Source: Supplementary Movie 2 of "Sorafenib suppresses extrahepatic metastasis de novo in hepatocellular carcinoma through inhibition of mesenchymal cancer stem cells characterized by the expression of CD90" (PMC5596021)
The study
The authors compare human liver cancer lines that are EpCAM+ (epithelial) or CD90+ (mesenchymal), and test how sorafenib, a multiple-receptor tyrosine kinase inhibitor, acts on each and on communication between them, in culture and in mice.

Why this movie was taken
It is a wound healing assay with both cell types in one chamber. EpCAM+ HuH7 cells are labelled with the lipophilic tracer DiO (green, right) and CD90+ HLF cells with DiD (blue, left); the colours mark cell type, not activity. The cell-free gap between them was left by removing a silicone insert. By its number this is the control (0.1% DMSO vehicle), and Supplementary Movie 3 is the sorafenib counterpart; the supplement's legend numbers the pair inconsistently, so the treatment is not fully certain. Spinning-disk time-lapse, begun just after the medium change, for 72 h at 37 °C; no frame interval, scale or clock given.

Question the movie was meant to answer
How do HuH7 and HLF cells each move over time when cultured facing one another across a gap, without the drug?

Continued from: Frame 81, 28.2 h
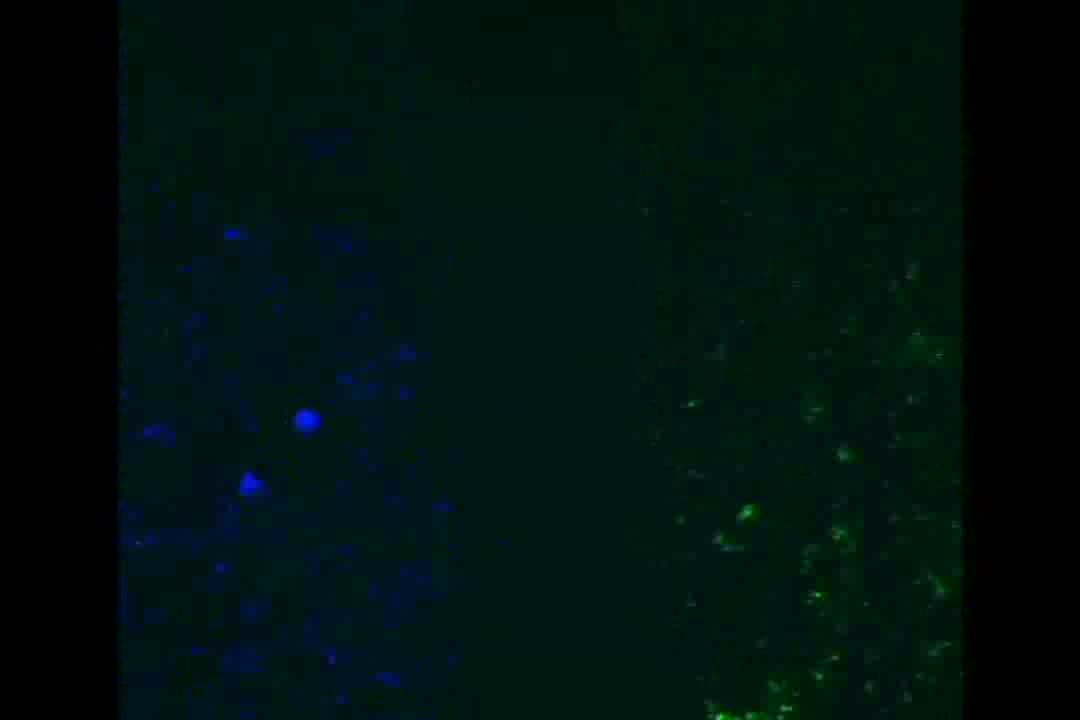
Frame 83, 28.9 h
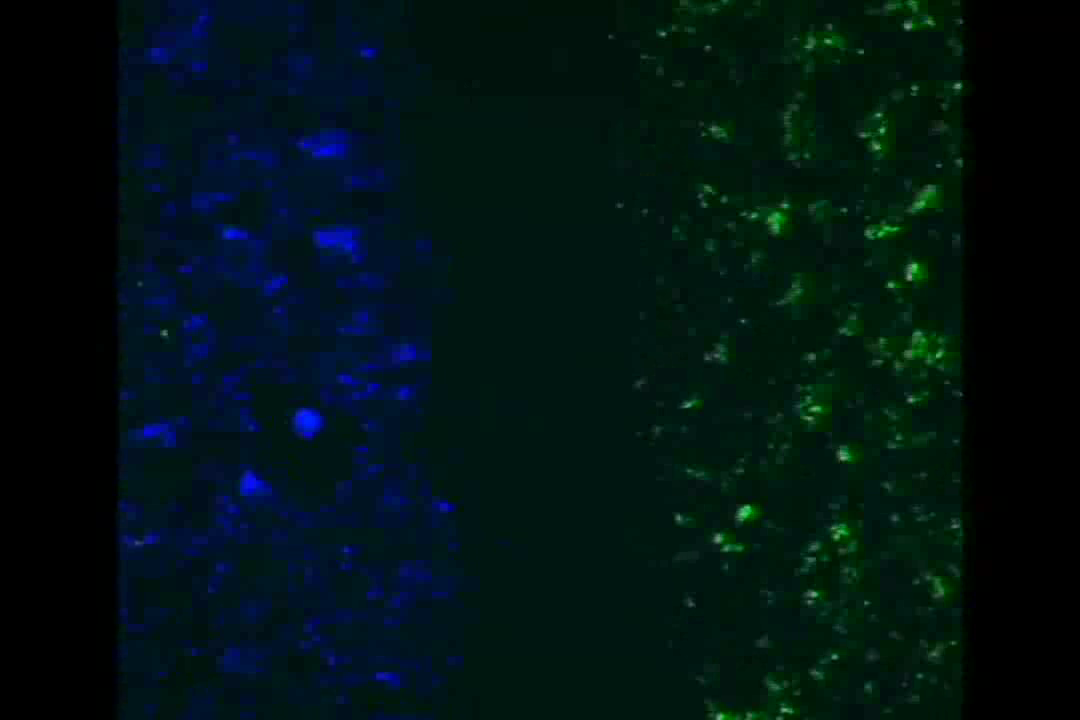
HuH7 and HLF cells are back in view as two intact layers, showing that both populations came through the blackout without visible mass detachment. Most DiO and DiD landmarks return by 28.6 h in fixed positions and then only sharpen, including those in the upper part of both layers, so the earlier dimness there was incomplete image recovery, not local cell loss. The gap remains open and neither front visibly advances. A few DiO puncta lie just ahead of the main HuH7 signal, perhaps in thin or weakly labelled edge cells, though shed material is possible.

The rounded HLF cell or cluster still sits in its bare patch, now about nine hours after rounding if it is the same one. It neither respreads nor fragments, which keeps poor adhesion or prolonged arrest possible. The angular neighbour at the edge of the patch also stays put, and other strongly labelled bodies reappear elsewhere in the layer, so brightness here marks heavily labelled or taller cells rather than new divisions.

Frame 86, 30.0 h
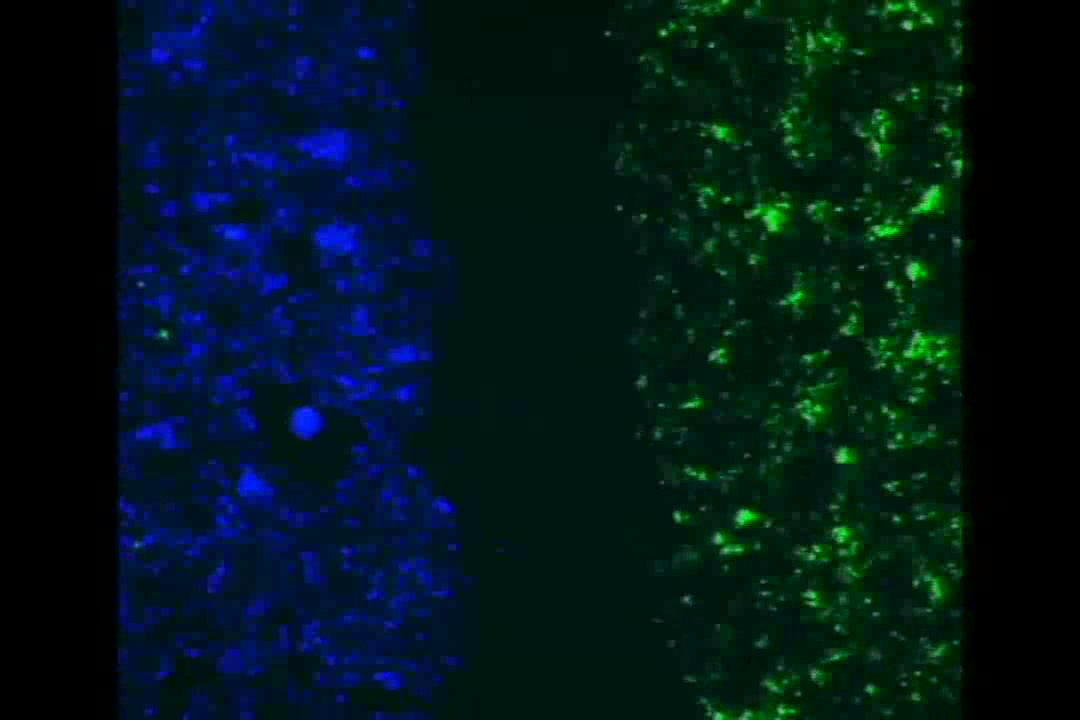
HLF and HuH7 cells are still holding their fronts across an open gap, and nothing in this hour looks like migration. DiO and DiD brighten together, mostly after 29.3 h, while the landmarks stay fixed, so weakly labelled cells are coming back into view as the image recovers. HLF cells have not suddenly filled their layer: the fuller margin was probably there all along.

The DiO puncta seen ahead of the HuH7 sheet at 28.9 h now join a fainter, nearly continuous edge signal. This favours thin or weakly labelled edge cells over shed material, and fits a sheet still held together.

The rounded HLF cell or cluster remains smooth and intact about ten hours after rounding, if it is the same one, with no respreading or fragments. The bare patch around it is sharply outlined again and still open, but about a third smaller than at 3 h: neighbouring HLF cells have been edging into it slowly all along.

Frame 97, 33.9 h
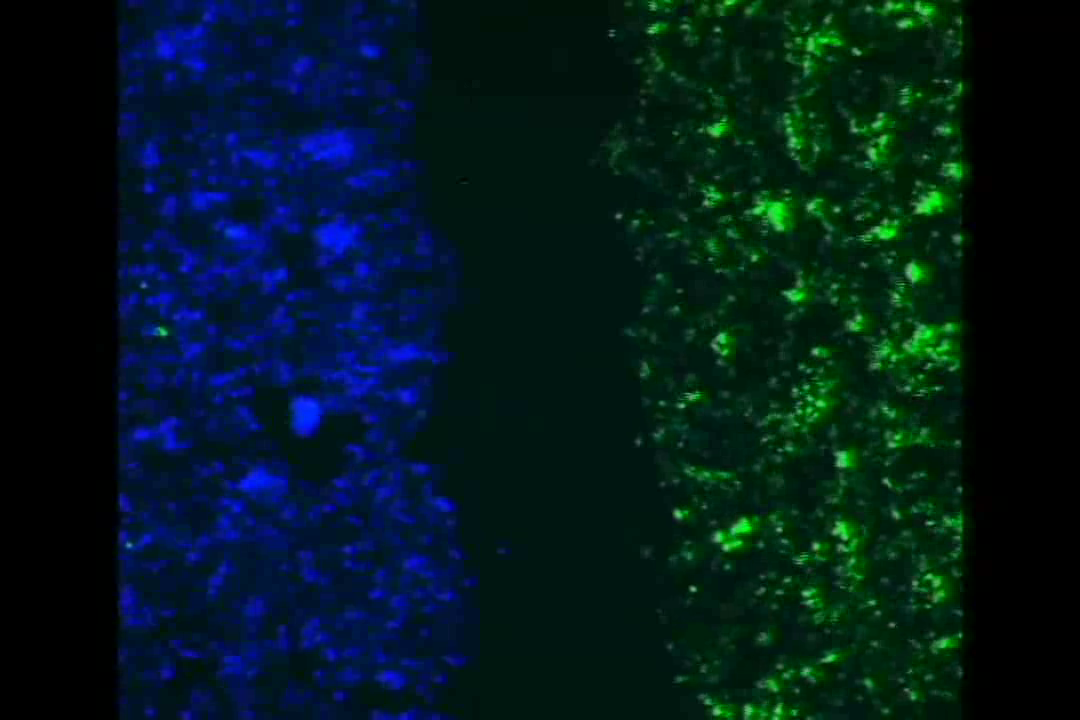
The rounded HLF cell or cluster is remodelling at last: from about 31.4 h it lengthens from a disc into an oval and by 33.9 h looks slightly pinched, still with a mostly smooth outline. If it is the same body, it has changed shape some 11–14 h after rounding. It could be starting to reattach, dividing late after an arrest, or blebbing before death; a cluster of two cells shifting would look similar. No separate daughters or fragments are visible. The HLF signal above comes closer to it and the patch loses about a fifth of its area, while the angular neighbour flattens and widens, as a cell gripping the substrate would.

HuH7 cells push the upper bulge of their edge a little further into the gap, with faint DiO ahead of the former margin from about 32.5–33.2 h and no cell detaching. With the image recovered, both margins can be compared with those just before the blackout: each has gained about 3% of the starting gap in nine hours, HLF cells slightly more than HuH7 cells. Slow closure therefore went on through the period when it could not be seen.

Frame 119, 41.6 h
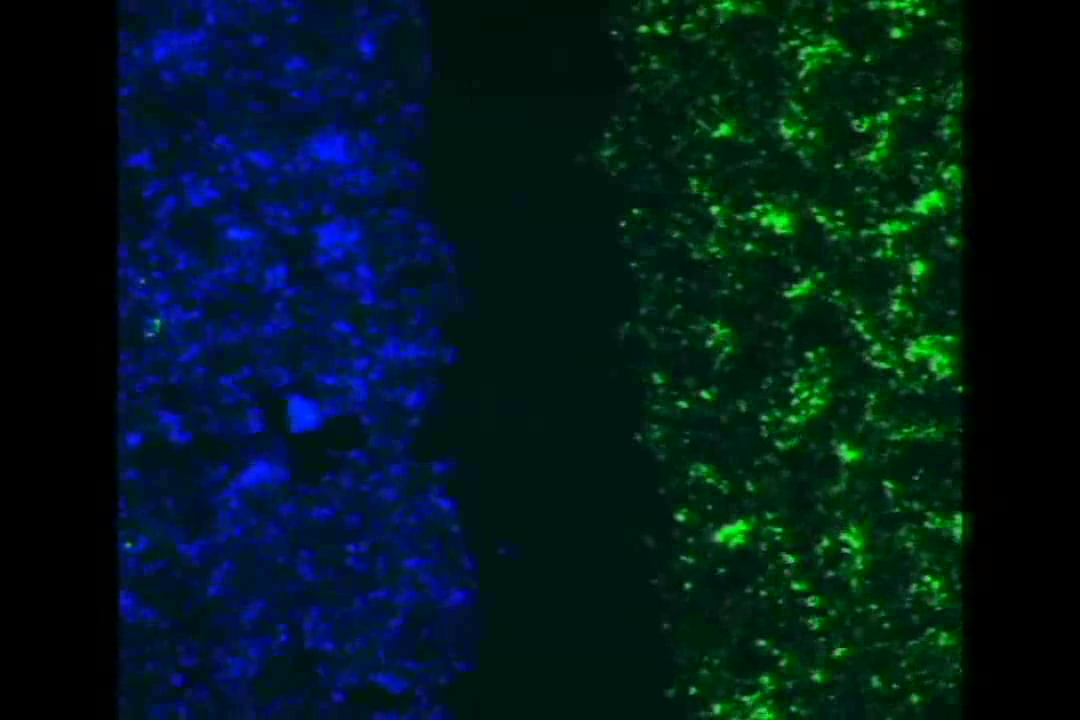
The once-rounded HLF cell or cluster may be regaining grip on the substrate. Its pinched oval broadens into a wedge by about 39 h, then draws out toward the gap by 41.6 h. With no fragments or separate daughters, this fits reattachment better than late division or death, though its straight sides owe something to image compression. The angular neighbour stretches into a slanted streak, and HLF signal edges in from the side away from the gap, so the bare patch loses about half its remaining area, faster than before and by local spreading more than travel.

Both fronts still only creep, each by about 2% of the starting gap. HLF cells fill out their margin, while HuH7 cells extend a little along the upper half of theirs, with a faint DiO punctum ahead of the bulge but no clear detached cell.

The DiO spot among HLF cells separates into several puncta and shifts away from the gap relative to a steadier DiO speck nearby. This supports real local movement, probably in or on an HLF cell, rather than HuH7 invasion.

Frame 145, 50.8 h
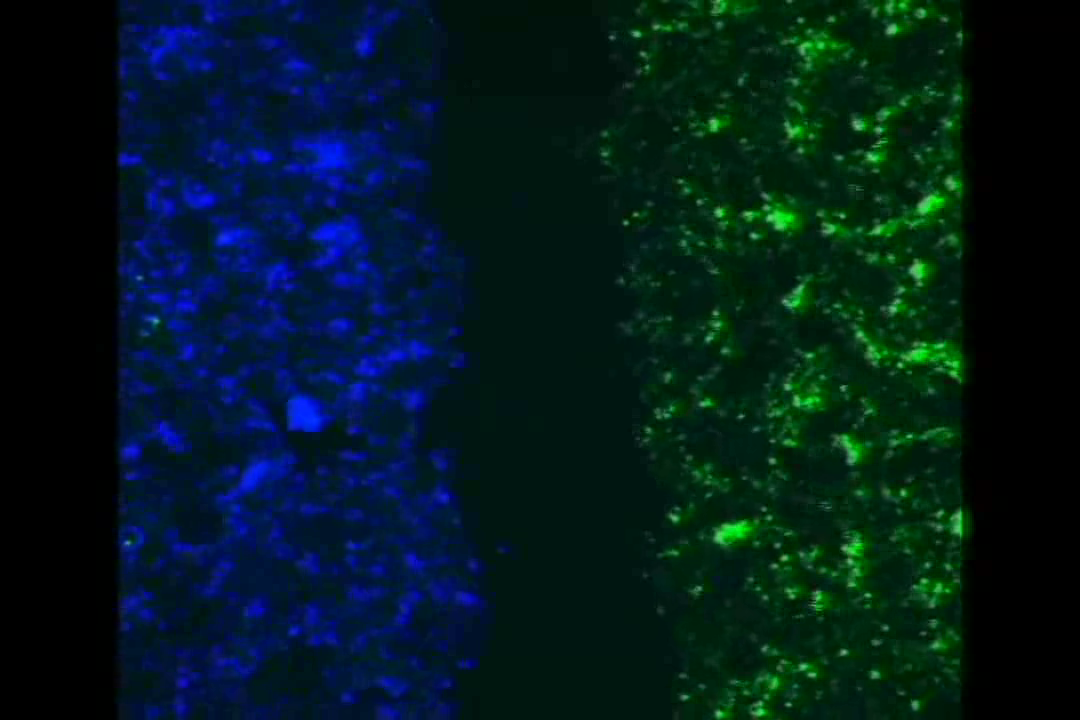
HLF cells are mainly closing the hole inside their own layer, while both fronts still creep. DiD signal moves into the bare patch from the side facing the gap, mostly after about 45 h, leaving only a small dark pocket by 50.8 h. Cells spreading or dividing could both supply this cover. The angular neighbour keeps lengthening into a slanted streak, as an attached, polarising cell would.

The once-rounded HLF body instead loses its extension toward the gap after about 47 h and becomes a compact block again, so any grip it had gained in that direction was weak or temporary. It remains unfragmented, with no visible daughters.

HLF cells advance at the upper margin and central bulge, by nearly 3% of the starting gap on average; just behind that bulge, scattered DiD gathers into a slanted row, suggesting local alignment. HuH7 cells gain slightly less, about 2%, along a connected edge. Deeper in their sheet, DiO puncta link into longer rows, through cell alignment or dye redistribution.

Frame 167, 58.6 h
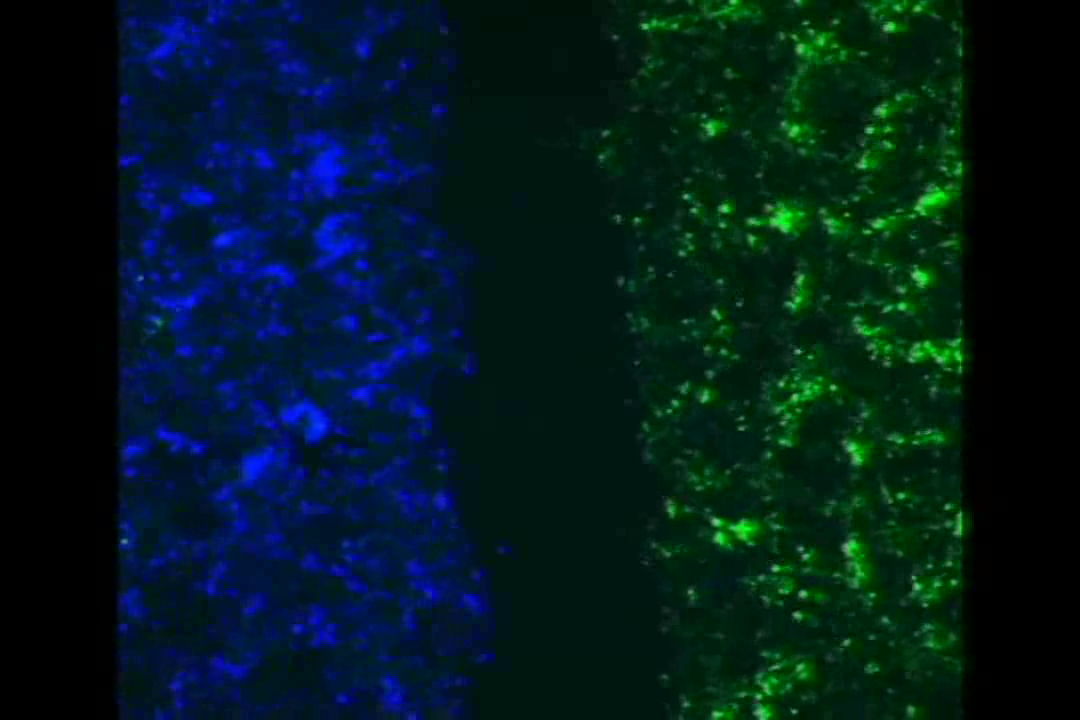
The once-rounded HLF body is opening out, probably as its membrane dye separates from an unlabelled interior. From about 53 h the centre of its compact block dims step by step, giving a ring by 54.7 h whose dark centre deepens until about 56 h, while its outline widens by roughly a seventh; one side then fades to leave a hook by 58.6 h. DiD labels membranes and vesicles but not the nucleus, so a flattening cell could expose its nucleus this way; a large vacuole, or a cluster whose cells are parting, would look similar. The change takes about three hours and runs through many images, so it is not an effect of one image refresh. A bright HLF cluster above opens into a similar ring. No fragments or clear daughters appear, and the dark pocket beside the body keeps shrinking, while the slanted neighbour shortens, so its elongation was temporary.

Both fronts still creep. HLF cells edge forward along much of their margin; HuH7 cells gain less but stay connected, with faint DiO reaching ahead of the upper bulge, perhaps a thin protrusion or shed material.

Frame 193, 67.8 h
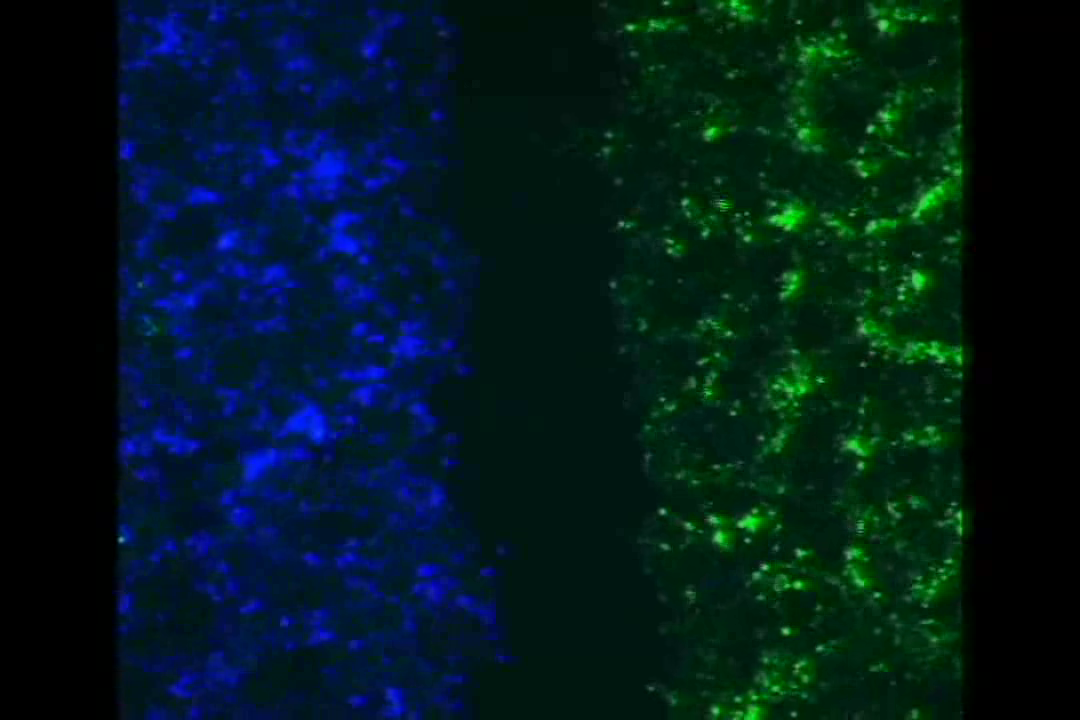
HLF cells have almost sealed the hole in their own layer. The once-rounded body does not keep its open hook: DiD fills the dark centre between about 60 and 63 h, leaving a solid wedge that then holds its shape. The ring-like cluster above also becomes more compact. A lasting flattening around an exposed nucleus therefore looks unlikely; a transient vacuole, or neighbouring cells shifting or overlapping, fits better. The small dark pocket beside the wedge fades into weakly labelled cover by about 62 h, probably thin spread cells, still without visible fragments or daughters. The slanted DiD row behind the central bulge breaks into separate clusters, so that alignment was temporary.

At the gap, closure is slowing. HLF cells gain slightly, mainly at the lower margin, while HuH7 cells inch forward along several parts of a connected edge; together they close about 2% of the starting gap in nine hours, less than half of what they closed between 42 and 51 h. With the gap still wide open at nearly 68 h, neither line shows rapid invasion, and the mesenchymal HLF cells have no obvious advantage.

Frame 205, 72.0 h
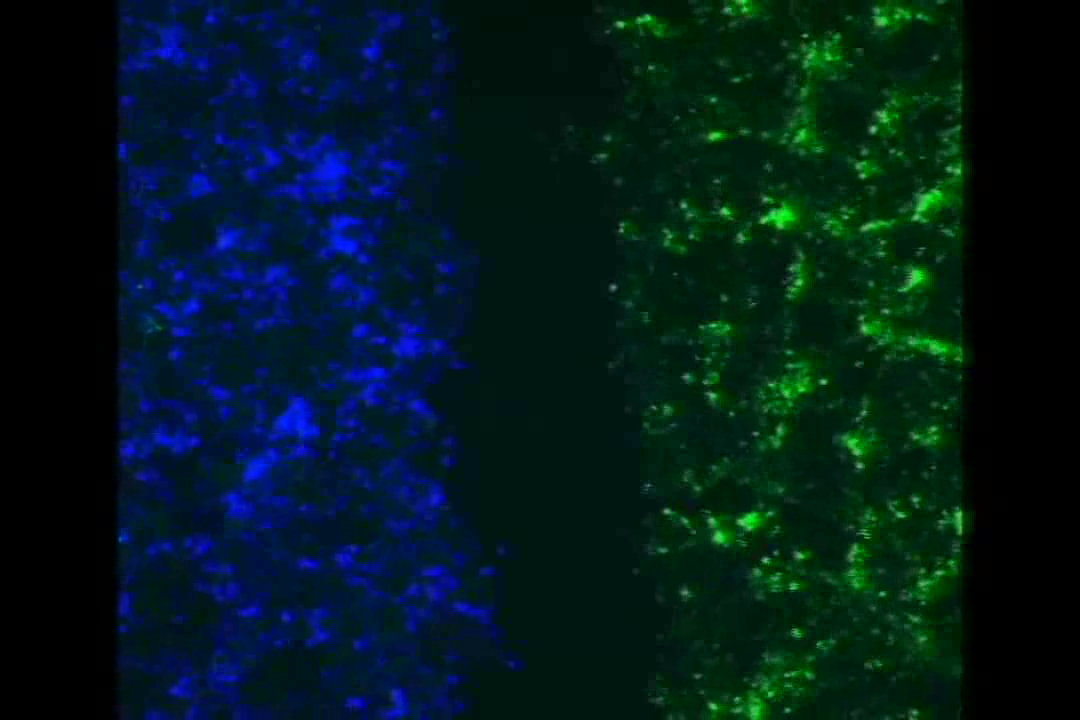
HLF and HuH7 cells end the recording still facing each other across a wide gap, with closure almost stalled and their last movements local. At the lower HLF margin, a small DiD projection reaches slightly further out, probably a protruding edge cell, while the front as a whole does not move. HuH7 cells stay connected and gain about 1% of the starting gap. Bright DiO at the upper bulge stays where it was, with a few faint specks changing ahead of it, and a punctum seen off the lower edge only in the last image is too brief to interpret.

The once-rounded HLF body and the cluster above narrow, mostly in the last hour. They may be spreading thinner or sharing out dye, though an image refresh probably sharpens the change. The former bare patch stays covered, and the body's fate is unresolved, with no clear division or fragmentation.

Over 72 h, HuH7 cells creep as a sheet, while HLF cells fill their own layer and advance about as far; each front covers nearly a fifth of the starting gap. Neither shows directed attraction to the other. In the sister culture the gap does not close and HLF cells pull back slightly while their layer opens up, so this culture behaves like the less inhibited one, as expected for the vehicle control.

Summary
Losing neighbours on one side lets edge cells protrude into free space, while cells behind follow and may divide. HuH7 cells advanced as a connected sheet, as junctions would allow. HLF cells moved along a more ragged front and filled the holes in their own layer: its uncovered area fell from about 14% to under 2%. The gap narrowed by nearly two-fifths overall, at a slow, fairly steady pace from the first hours and more slowly in the last 20 h. By 72 h, lower HLF edge cells had drawn level with a DiD speck that kept its distance across the gap, so this is not drift of the field. The bare patch beside the rounded HLF body shrank throughout: a third smaller by 30 h, most of it gone by 51 h, covered by about 62 h. The near-total signal loss around 26 h was an imaging failure. Both layers jumped together just before it and returned by 28.2–28.9 h, and the sister movie went dark at nearly the same frames.

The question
Largely answered. HuH7 and HLF cells both move slowly toward each other, and neither crosses the gap nor meets the other. The 22.6, 41.6 and 72 h frames show this best; 0 h is coarsely encoded and 28.2 h is unusable for fronts. Each line covers nearly a fifth of the starting gap, so the mesenchymal line has no clear advantage; HLF cells gain slightly more after 24 h. HuH7 cells keep a connected sheet, while HLF cells send out a few edge projections late. In Supplementary Movie 3 the gap hardly changes, the HLF front draws back by 3–5% of the gap and the uncovered part of its HLF layer grows from about 9% to 23%. That contrast fits this movie as the vehicle control and Movie 3 as sorafenib, although one field of each cannot prove it. The movie cannot separate migration from division, or show whether facing the other line matters, without single-line controls. Times are also uncertain: Movie 3 runs 35 frames longer, so if both share one frame interval and Movie 3 lasted 72 h, this one is about 15% shorter than labelled.

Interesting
HLF cells close holes in their layer here but open them in the sister culture. Sorafenib may weaken HLF spreading, division or survival more than it affects HuH7 cells, whose sheet stays intact there. The contrast is clear; the cause is a guess. Nuclear tracking with a death dye in both treatments would test it.

A DiO spot among HLF cells moved steadily away from the gap and later became several puncta, while a DiO speck nearby stayed in place. HLF cells may carry HuH7 membrane and move rearward inside their layer. The movement is secure, uptake is not; the spot was there at the start, so carry-over is likely. Confocal sections and genetically encoded membrane tags would test it.

HuH7 cells show coarser DiO patches by 72 h, by about a third in size, a change not seen in the sister culture; the areas between patches do not lose signal. Division may have shared out the dye unevenly, dye may have pooled in vesicles, or focus may have changed after the blackout. My confidence is low; nuclear tracking, or EdU labelling of parallel cultures, would distinguish these.

